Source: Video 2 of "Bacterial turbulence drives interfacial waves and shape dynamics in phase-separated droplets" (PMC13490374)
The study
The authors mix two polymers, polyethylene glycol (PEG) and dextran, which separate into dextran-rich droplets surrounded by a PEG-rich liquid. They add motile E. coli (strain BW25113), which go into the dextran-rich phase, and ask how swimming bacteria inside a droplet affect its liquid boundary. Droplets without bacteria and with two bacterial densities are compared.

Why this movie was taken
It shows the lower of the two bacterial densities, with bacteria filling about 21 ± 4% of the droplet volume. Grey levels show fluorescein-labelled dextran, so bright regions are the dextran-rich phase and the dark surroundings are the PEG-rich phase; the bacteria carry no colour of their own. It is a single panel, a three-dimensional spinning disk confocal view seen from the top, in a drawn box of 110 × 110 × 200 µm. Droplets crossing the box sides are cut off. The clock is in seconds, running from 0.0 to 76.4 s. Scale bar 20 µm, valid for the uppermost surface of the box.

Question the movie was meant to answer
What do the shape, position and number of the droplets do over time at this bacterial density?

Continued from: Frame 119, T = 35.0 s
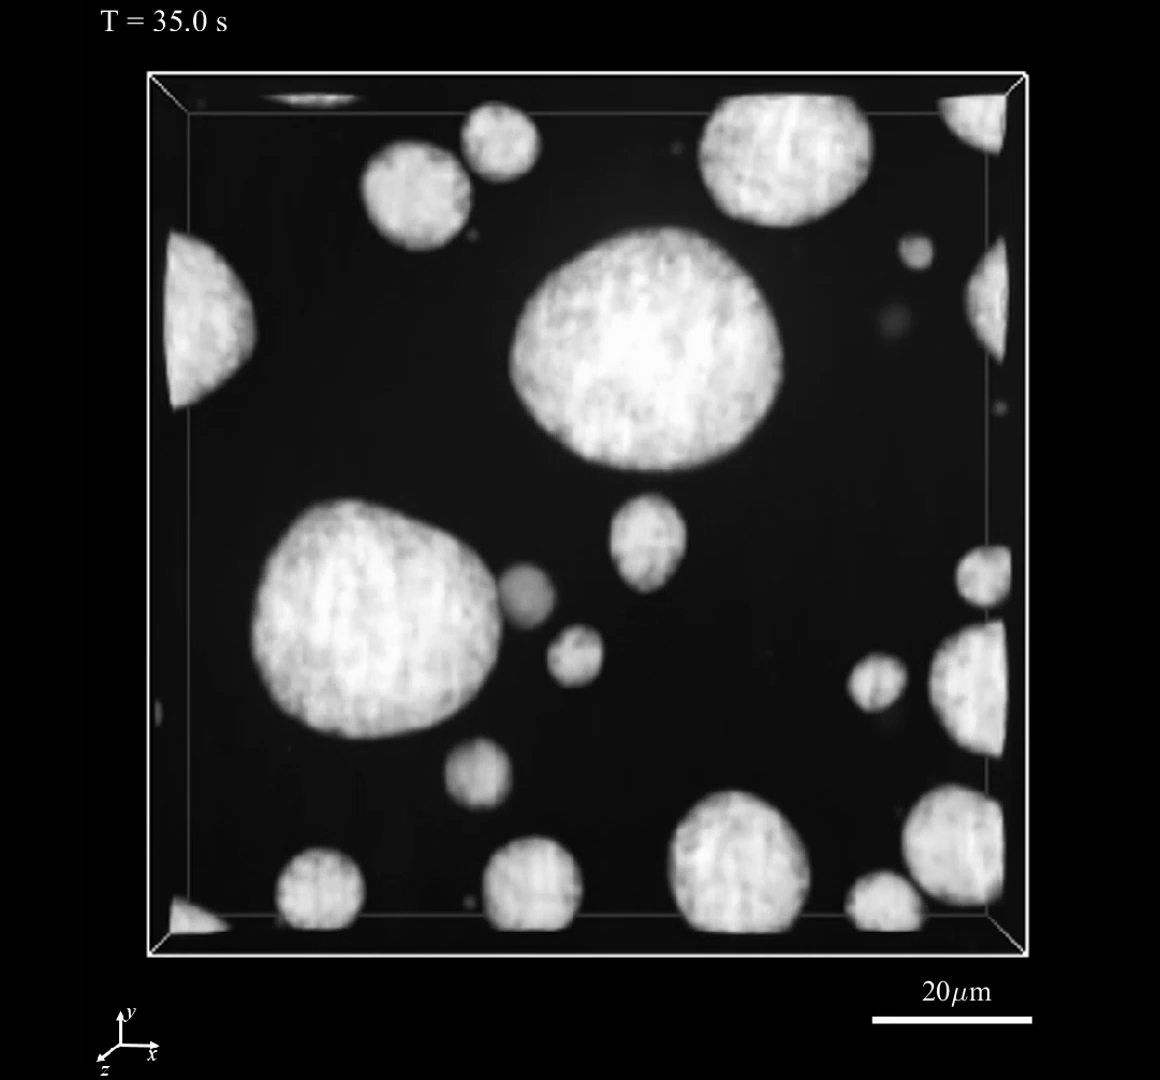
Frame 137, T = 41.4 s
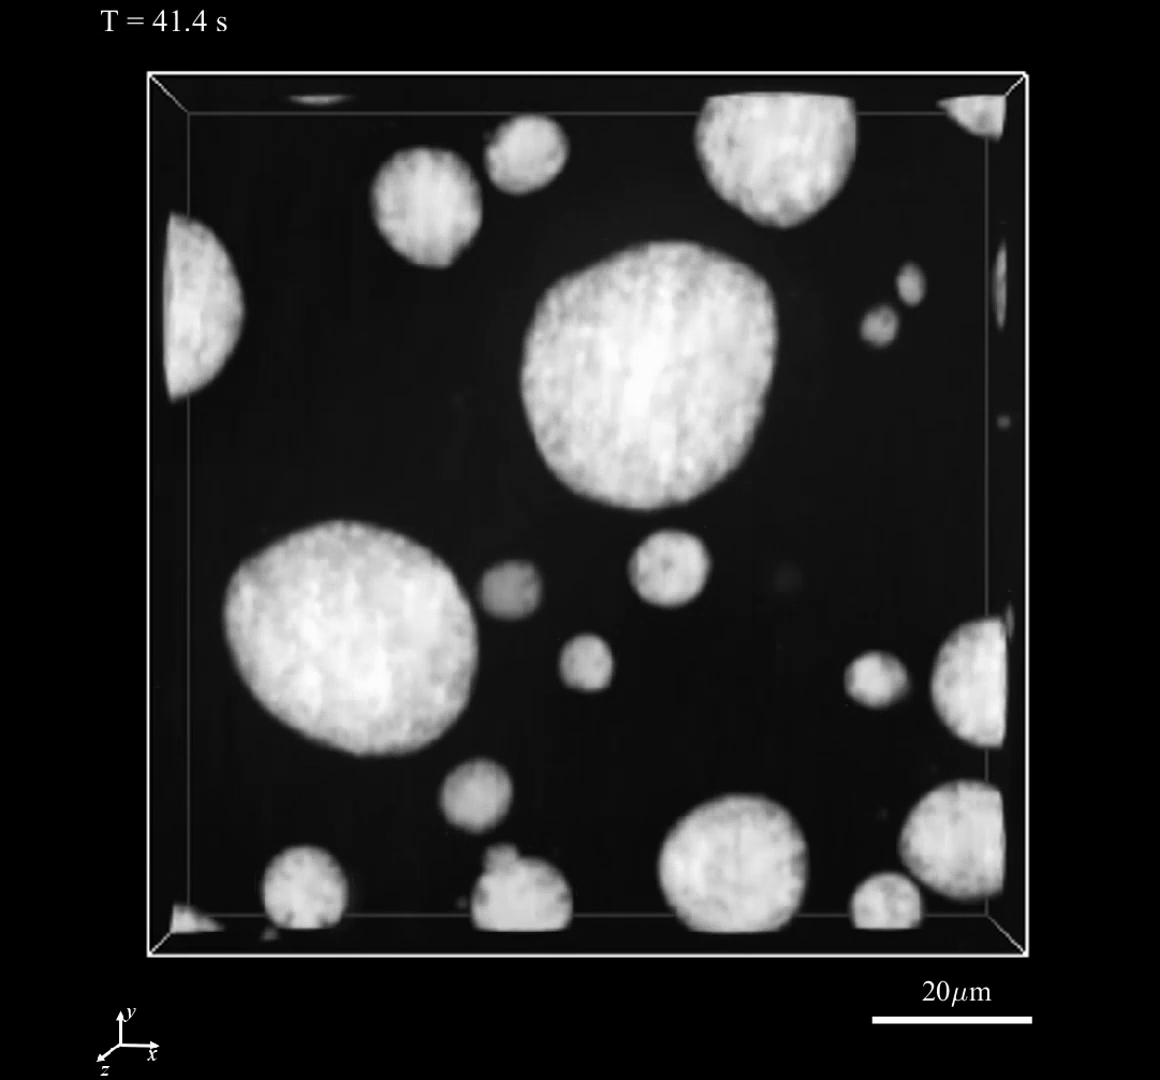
The swimmers keep supplying fresh, local stress, and neither large droplet relaxes to a sphere. At 35.7 s the central droplet has one tapered end and a flattened opposite flank. It leans along one diagonal by 37.9-39.3 s, and by 41.4 s it has a squared shoulder on the other. The lower-left droplet stretches upright with a pointed base at 37.1 s, then ends lying obliquely sideways. Such corners imply uneven pushing along the boundary, probably by cells briefly gathered there.

The bump on the lower droplet returns at 37.1 s, and by 40.0 s it looks like a small, nearly complete sphere at the edge. This weakens the earlier absorption reading and favours a neighbour slipping in and out of view, although budding cannot be excluded.

The faint droplet touching the lower-left one separates intact. At the right side, a small droplet narrows progressively to a sliver, consistent with drifting out of the box. No fusion or division is clear.

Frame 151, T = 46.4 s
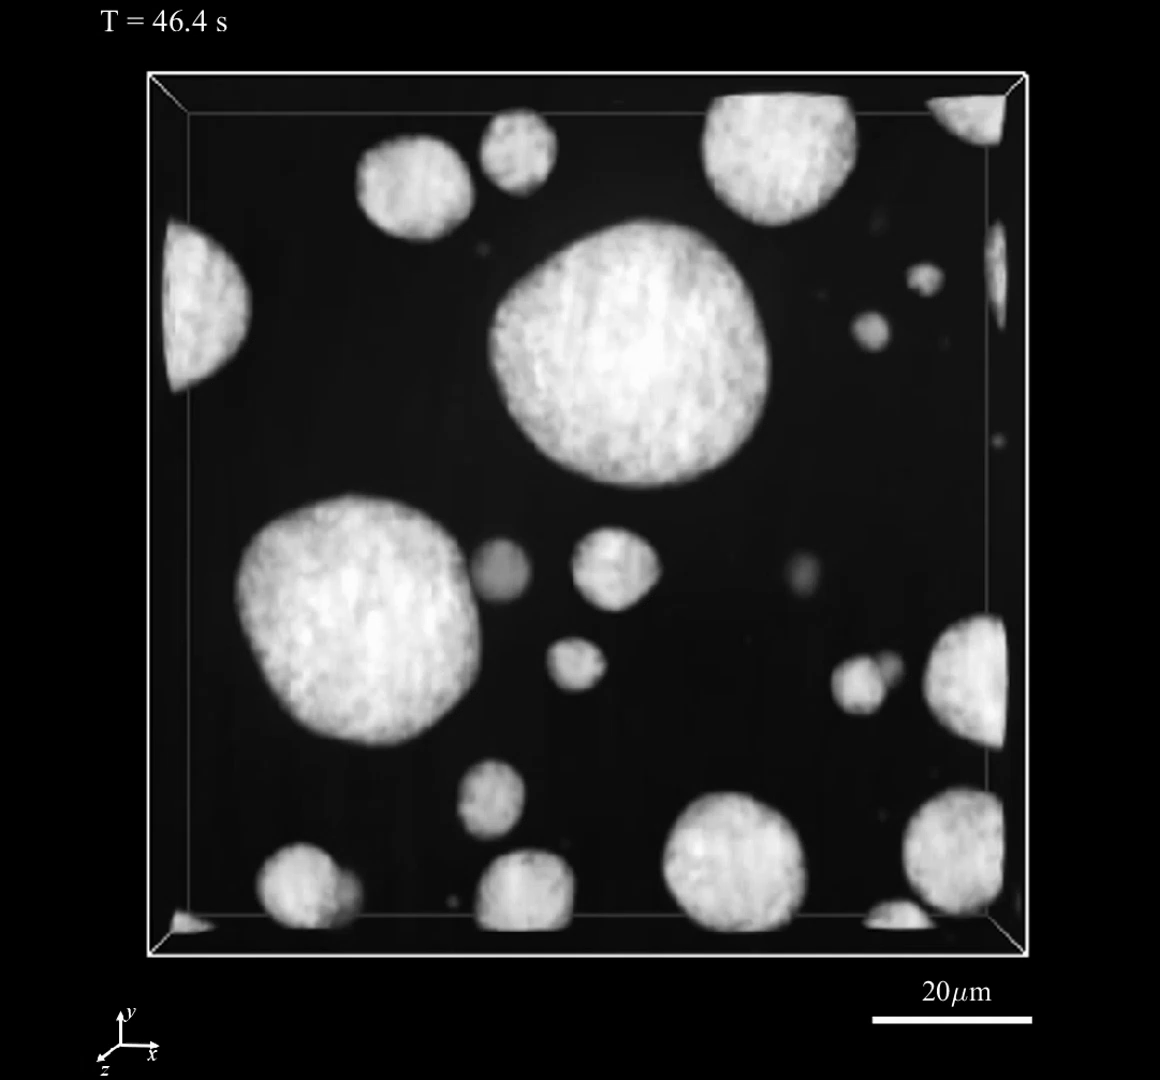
The bacteria keep shifting their push faster than tension can round the droplets, without visibly breaking them. The central droplet is nearly round at 42.1 s, gains a flattened lower flank at 42.9 s, and draws to a blunt point at its lower end by 43.6 s. By 44.3 s that point is gone and it lies sideways; it is obliquely upright at 45.7 s and has a blunt corner at one side by 46.4 s. A single-ended point suggests concentrated local pushing, probably by swimmers gathered there, and its loss within 0.7 s shows how quickly tension or redirected forcing can erase it. The lower-left droplet goes from oblique to round to square-shouldered.

The bump on the lower droplet stands clear as a separate small droplet by 42.9 s, touches again at 43.6 s and is gone by 45.7 s. Its earlier returns now fit a mobile neighbour best; this last loss could be fusion or overlap in depth. A faint droplet emerges beside another lower droplet, probably from another depth. No fusion or division is clear.

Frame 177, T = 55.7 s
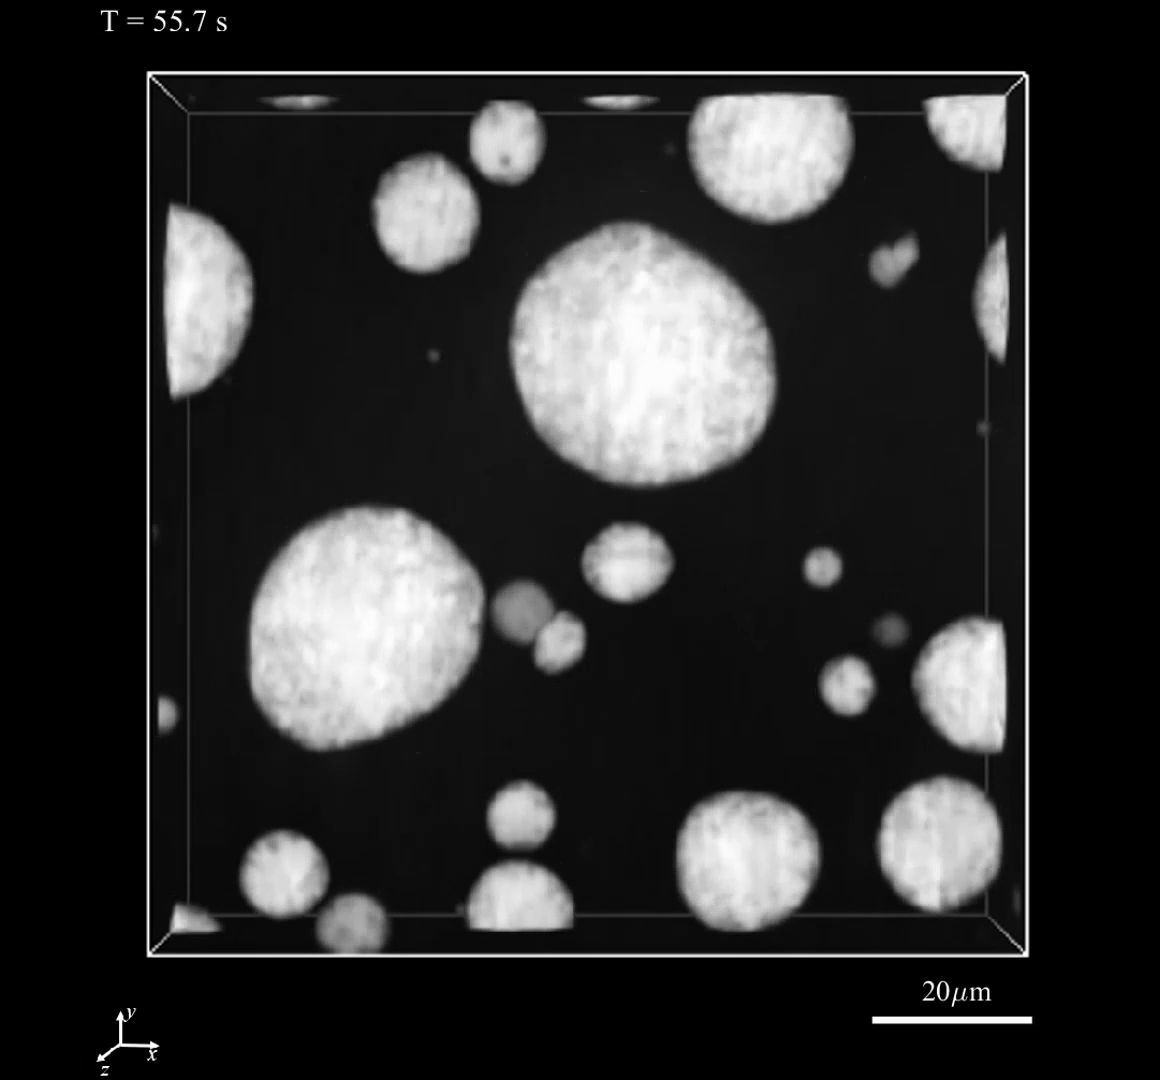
Two droplets near the lower right corner fuse while the swimmers go on redirecting stress on both large boundaries. A small droplet cut off by the lower box side moves inward and comes against its larger neighbour by 50.0 s; at 50.7 s it is gone and the neighbour's visible area has jumped, reaching about 200 from 162 µm² by 52.1 s, with its edge shifted toward where the small one lay. A droplet leaving the box would not enlarge its neighbour, so coalescence is the best reading. Here film drainage was probably quick, since close contact lasted only a second or two.

The central droplet leans obliquely upright at 47.9 s, has a flat flank at 50.7 s, is about 36 by 29 µm upright at 52.1 s, lies sideways by 54.3 s and stretches to about 39 by 31 µm at 55.0 s. At 55.7 s it has a blunt tip beside a flattened flank. The lower-left droplet draws out a blunt point on one side at 52.1 s, then swaps diagonals between 54.3 and 55.7 s. The 10 µm droplet below the central one also changes axis, so smaller swimmer populations bend their boundary.

Two small droplets near the upper right approach and form a notched pair by 55.7 s, touching or overlapping in depth. The faint neighbour beside a lower droplet moves clear and intact. No droplet visibly divides.

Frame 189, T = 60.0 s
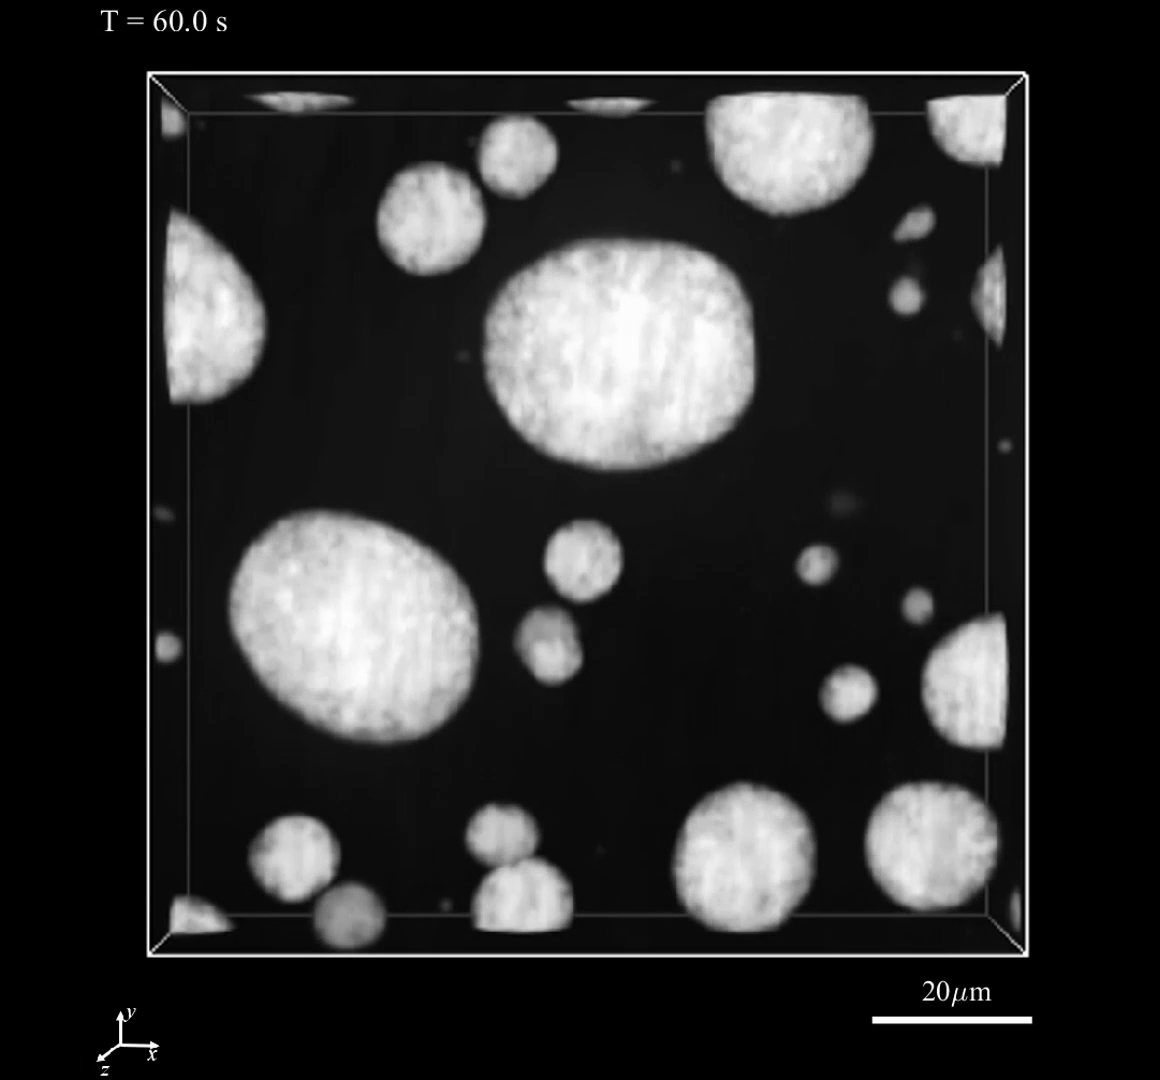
The swimmers push the central droplet's boundary out and then let it collapse at the same place within about a second. After an upright, nearly elliptical phase, the droplet draws one side to a blunt point by 57.9 s. The point is still there at 58.6 s, but by 59.3 s that flank is flat or slightly hollow, and by 60.0 s the droplet lies sideways at about 34 by 29 µm. Viscous recoil alone should round a point without carrying it past a curve into a flat, so the cells behind it probably dispersed while others pushed elsewhere. The lower-left droplet meanwhile swaps diagonal, rounds, stands upright and tilts again.

The notched pair near the upper right comes apart into two droplets several micrometres apart, so it had overlapped in depth or touched without fusing. The bright and faint droplets beside the lower-left one now overlap, still distinguishable by their brightness. Near the lower edge, two droplets come into apparent contact but stay separate. No fusion or division is clear.

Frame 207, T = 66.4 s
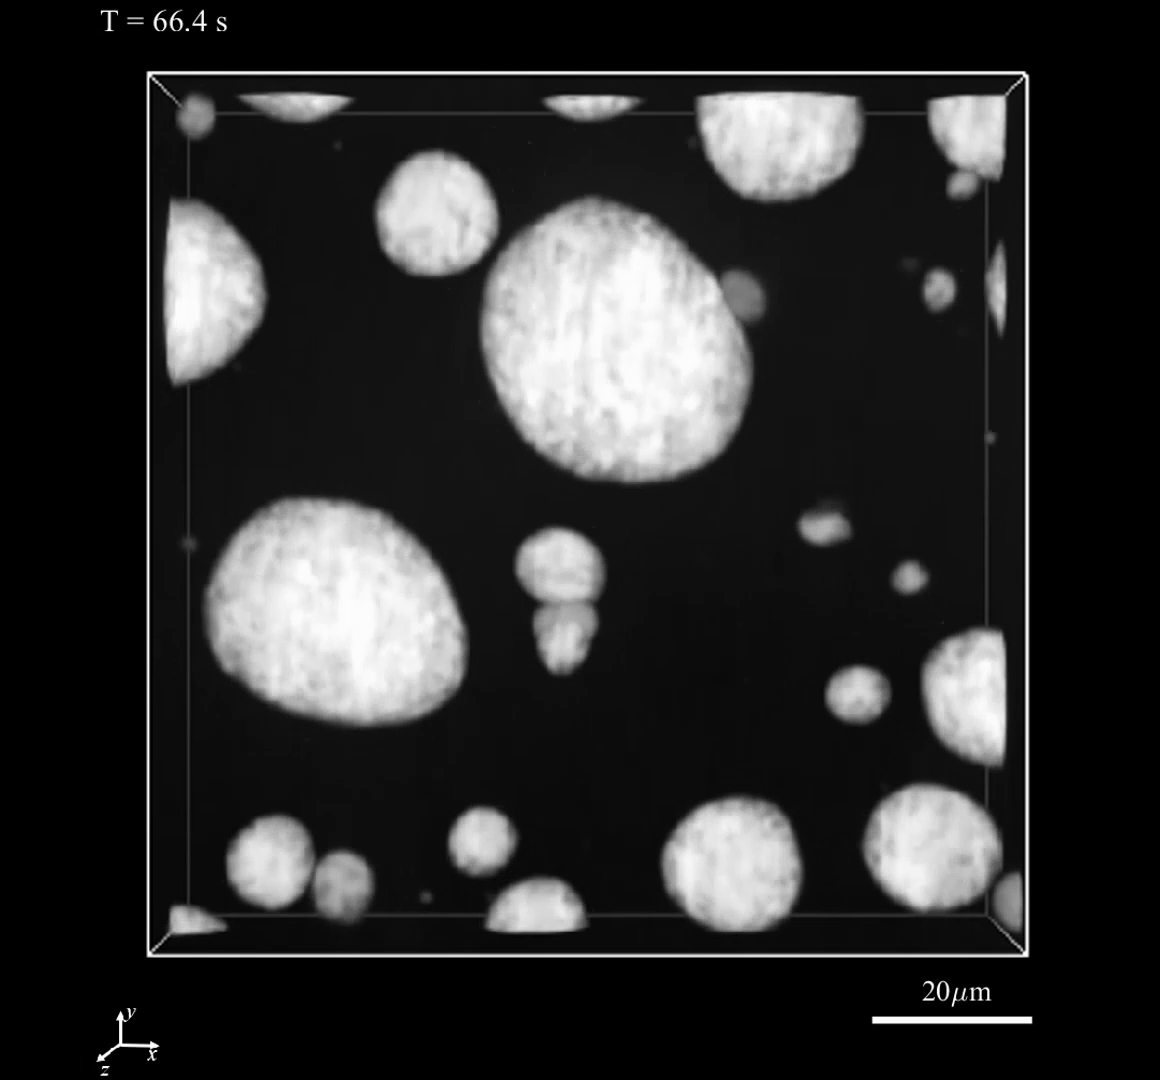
The droplets still coarsen by fusion while their bacteria deform them. Two droplets beside the central one, about 10 and 13.5 µm across, stay close together through 65.7 s; by 66.4 s a single, nearly round droplet about 15 µm across remains. Pooling the two volumes predicts about 15 µm, so coalescence fits better than the smaller droplet slipping out of view. Tension had rounded the product within 0.7 s.

The swimmers meanwhile swing the central droplet from tapered at one side to obliquely stretched, about 39 by 30 µm at 61.4 s, then upright and then sideways with a point opposite. At 65.0 s one flank is flat or slightly hollow between two blunt bulges, and by 65.7 s it is smoothly convex again. Separated groups of cells probably pushed out the bulges. The lower-left droplet becomes a rounded triangle at 62.9 s, then upright, then oblique.

A faint droplet emerges beside the central one, more likely from another depth than by budding, since it appears dim and whole. The contacting pair near the lower edge separates intact; no division is evident.

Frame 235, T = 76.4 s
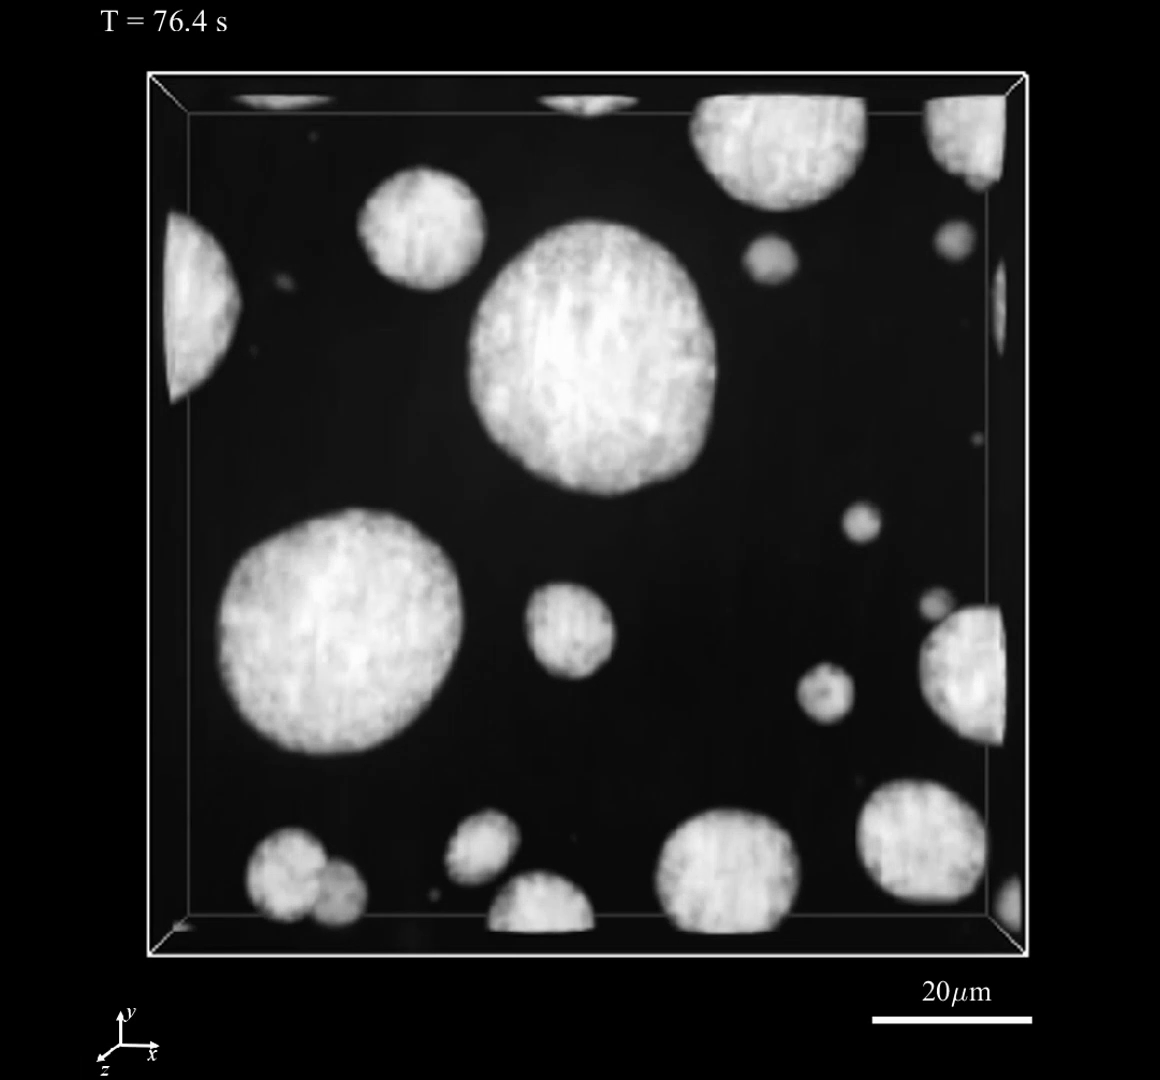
Fusion continues below the central droplet while the swimmers go on bending the boundaries. There, a body about 10 µm across has a tapered partner that resolves by 67.9 s into two smaller droplets of about 7 µm, one fainter. Both are still distinct at 69.3 s, but at 70.0 s only one droplet remains, drawn to a blunt tip, and it rounds up by 70.7 s. Its diameter, about 11.3 µm, matches the large body plus one partner (about 11.2 µm) better than all three (about 12 µm), so at least one probably fused and the other may be hidden in depth.

The bacteria draw the central droplet out to about 40 by 30 µm at 68.6 s, its most elongated shape, with a shallow hollow along one flank. It has a blunt side tip at 69.3 s and an oblique stretch at 71.4 s. It is almost circular by 73.6 s, yet by 74.3 s it has a flat lower flank and a slightly hollow side between corners. Tension can restore roundness but not hold it against renewed local forcing. The faint neighbour separates intact.

Across the movie, activity probably drives the persistent shape fluctuations, and none divides a droplet; droplets drift and repeatedly fuse. Entries, exits and overlap make the total count unreliable.

